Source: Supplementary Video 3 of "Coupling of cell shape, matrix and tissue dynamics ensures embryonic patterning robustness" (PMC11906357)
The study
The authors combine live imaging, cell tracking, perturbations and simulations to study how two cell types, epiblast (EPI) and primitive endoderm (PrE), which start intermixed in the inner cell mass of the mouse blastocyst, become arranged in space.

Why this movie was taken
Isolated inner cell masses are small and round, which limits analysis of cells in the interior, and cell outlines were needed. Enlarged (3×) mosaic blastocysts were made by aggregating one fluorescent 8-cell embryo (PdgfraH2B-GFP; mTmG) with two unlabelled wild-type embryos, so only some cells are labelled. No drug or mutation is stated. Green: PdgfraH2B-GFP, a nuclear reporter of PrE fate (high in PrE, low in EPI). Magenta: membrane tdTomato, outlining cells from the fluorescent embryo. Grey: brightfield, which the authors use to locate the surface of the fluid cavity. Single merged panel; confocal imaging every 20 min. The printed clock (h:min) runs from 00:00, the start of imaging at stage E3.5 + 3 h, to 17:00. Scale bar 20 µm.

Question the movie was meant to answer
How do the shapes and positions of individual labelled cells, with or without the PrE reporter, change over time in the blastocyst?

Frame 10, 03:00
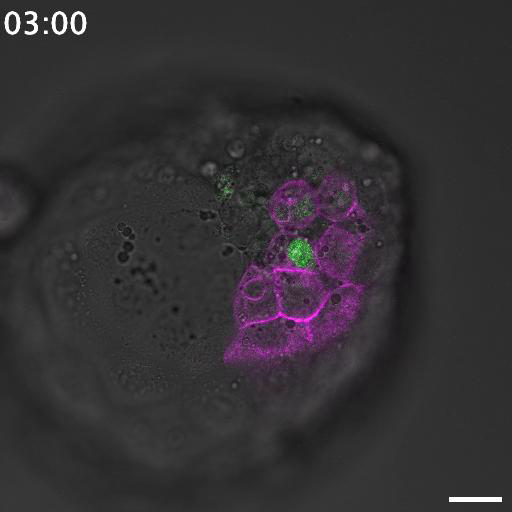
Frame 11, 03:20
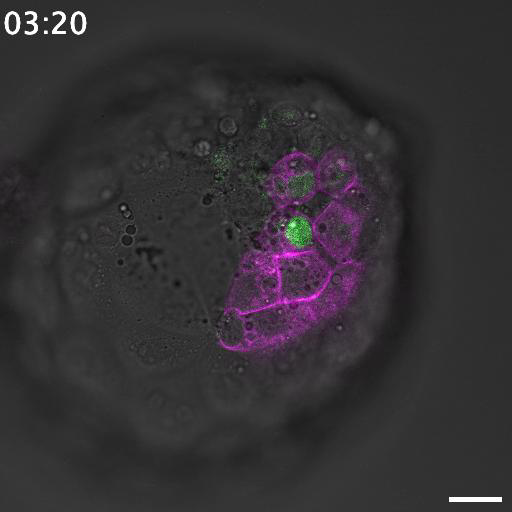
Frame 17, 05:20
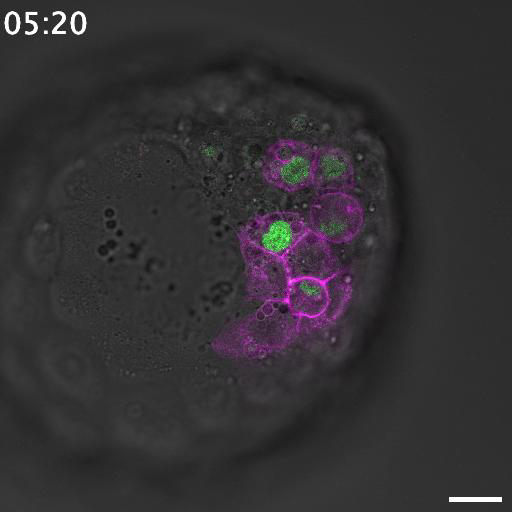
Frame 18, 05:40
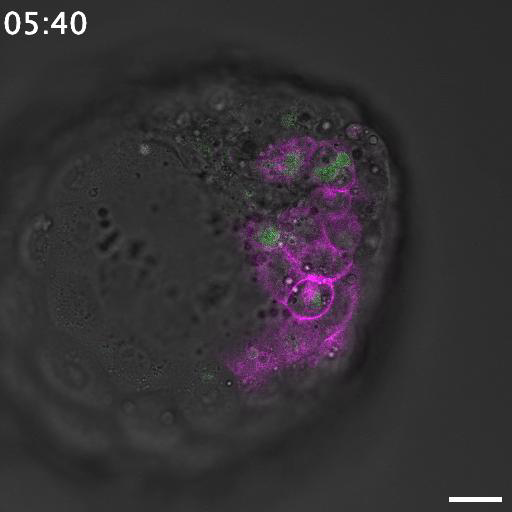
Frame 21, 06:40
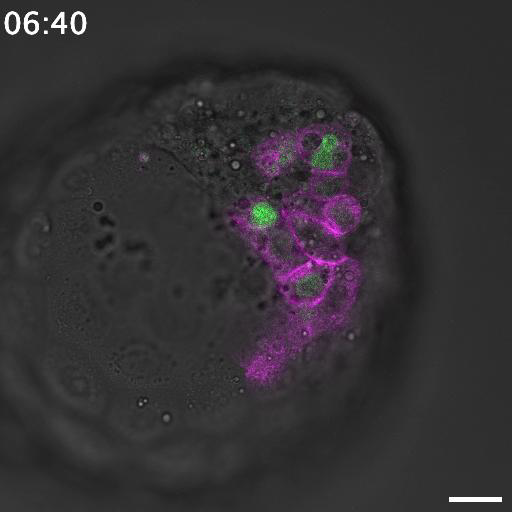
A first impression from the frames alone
The PrE-biased cell reaches the cavity just as its outer neighbour swells into a sphere: a possible mitotic push. Seen: the outer low-reporter cell is polygonal at 03:40, oval by 04:20 and nearly circular, about 20 µm across, by 05:20. Over 04:20-05:20 the adjacent PrE-biased nucleus shifts roughly 5-7 µm cavityward. At 05:40 the sphere is replaced by smaller outlines, but the PrE cell stays at the margin. Established: mitotic rounding can exert force on neighbours and loosen contacts. Inference: rounding may have helped push the cell cavityward, with retention at the surface then acting as a ratchet. This offers a mechanical alternative to, or partner for, active protrusion. One example in one plane cannot separate coincidence, tissue turning and cause.

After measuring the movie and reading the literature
No clear push from the rounding neighbour
In one pair of cells, an endoderm-fated cell nears the fluid cavity while its neighbour rounds up, probably to divide, but the movement had already begun and the gap between them then widened, so a push is not supported, though one 20-minute step still fits it.

The decisive tests, 3D displacement, many mitoses against shuffled times, and blocking mitosis, cannot be run on this material. What follows is one pair of cells in one embryo.

The coincidence is real in outline. The low-reporter cell outside the PrE-biased cell becomes nearly circular by 05:20, carries a faint reporter band then, and gives way to two outlines, so it was probably dividing. Its apparent swelling is not confirmed: in Supplementary Video 4, the same cell in a better plane is already about 20 µm across at 02:00-03:20.

The push is not supported. The PrE nucleus moved cavityward in 3 of 3 steps before 04:00, at 3.4 µm in 60 min, and in 4 of 4 steps afterwards, at 5.3 µm in 80 min. Movement began before clear rounding and did not obviously speed up. This meets one of the first reader's refutation criteria, although the onset of rounding is uncertain within about an hour. From 04:20 to 05:20 the facing edge of the outer cell did not advance, and its distance from the PrE nucleus rose from 7.9 to 13.1 µm.

Some measurements go the other way. The largest step in the window, 2.7 µm at 04:00-04:20, falls in the rounding period and points almost directly away from the neighbour (13°). The cells touch or nearly touch until then in Video 4's plane. However, the outer cell's far edge moves too, so it translates rather than expands. 'Away from the neighbour' is also nearly 'towards the cavity' here, so direction cannot separate them.

The preferred explanation is the cell's own migration, at about 60%. The source paper appears to use these very cells in Fig. 3b and marks the PrE protrusion at 04:40 and 05:20. Yet in this cell the protrusion is clear only after movement has begun. From 04:40 the nucleus closes on the tip, from 19.1 to 15.8 µm by 06:00, which fits a body following its protrusion but does not prove force. Support for active migration is population-level: tracks, actin and RAC1 perturbation, and aPKC inhibition.

As a check, I followed one other division in the movie, of a PrE-reporter cell at 09:40-10:00. Its neighbour moved away from the cavity, not towards it (0 of 1), with plane change as a confounder.

No neighbour-mitosis analysis appeared in the passages read of the source or of PMC8896887, which excluded mitotic cells from several measurements. A reviewer raised divisions as a perturbation. The general question stays open; this pair is not evidence for it.

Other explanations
1) Mitotic push (about 13%). For: the largest single step among frames 10-17, 04:00-04:20 (2.7 µm), falls within the rounding period and points 13° from directly away from the outer cell; from frame 12 to 14 the angle is 2°, from 14 to 17 it is 36°, from 16 to 17 it is 8°. In Video 4 the cells touch or nearly touch until about 04:20-04:40. Against: in that step the outer cell's far edge also moves cavityward (xmax 356 to 346), so it translates rather than expands; no true size increase is shown; separation widens later; earlier steps are as fast. The direction test is weak because 'away from the outer cell' and 'towards the cavity' are nearly the same here.

2) Local tissue shift, cavity remodelling or change of plane moving both cells (about 22%). For: both move together at frame 14, and displayed planes vary. Against: the PrE nucleus above stays at x 293-296 from frame 12 to 17, so no rigid shift.

3) Loosened contact releasing the PrE cell (about 5%). For: separation widens as the neighbour rounds. Against: in Video 5's plane they are apart by 03:40.

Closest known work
Nearest opened paper: PMC11906357 (source). Same two cells; it attributes PrE movement to protrusive migration. Different: neighbour division is not analysed in the passages read. What is left as new is only an untested coincidence in one pair.

PMC8896887 (opened, searched for mitosis and division): same tissue, EPI/PrE sorting by surface fluctuations; mitotic cells excluded from tension, doublet and expression measurements; no neighbour-mitosis test found in the passages shown.

PMC4696517 (abstract only): rounding MDCK cells can deform confining pillars, so a push is physically plausible; not blastocyst.

PMC6912163 (abstract only): lumen expansion aids EPI/PrE segregation; bears on the cavity-remodelling rival.

Seven searches returned no paper on neighbour rounding driving PrE steps; titles and abstracts only.

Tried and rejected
Second division as a within-movie check: a bright PrE-reporter cell divides at frames 30-31 (plate at 09:40, two masses at 10:00). The adjacent nucleus goes from x 330 (frame 29) to 349 and 351 (30, 31), away from the cavity; the dividing nucleus shifts 8 px the same way, so plane change or tissue shift contributes. It later moves to 341-344 together with the upper nucleus. So 0 of 1, and confounded.

Image-wide drift correction: about 24 px jump at frame 11, otherwise often locking to about 4 px; only x and relative distances used, and x may keep small drift. Frame 9 was dropped from rates because the nucleus was only partly in plane (283 px against 554 at frame 10).

Automatic Video 4 contours at frames 5, 16 and 17 were visibly wrong. Tip detection before Video 5 frame 15 picked up neighbouring cells or empty background and is rejected. Template matching failed for many Video 5 frames, so no calibrated tip speed. Video 5 gap profiles are one level, not 3D.

A second neighbour below rounds at frames 16-18, with a reporter plate at 17, so more than one cell may have been dividing nearby; it was not tested as a pusher. Video 2 not opened.

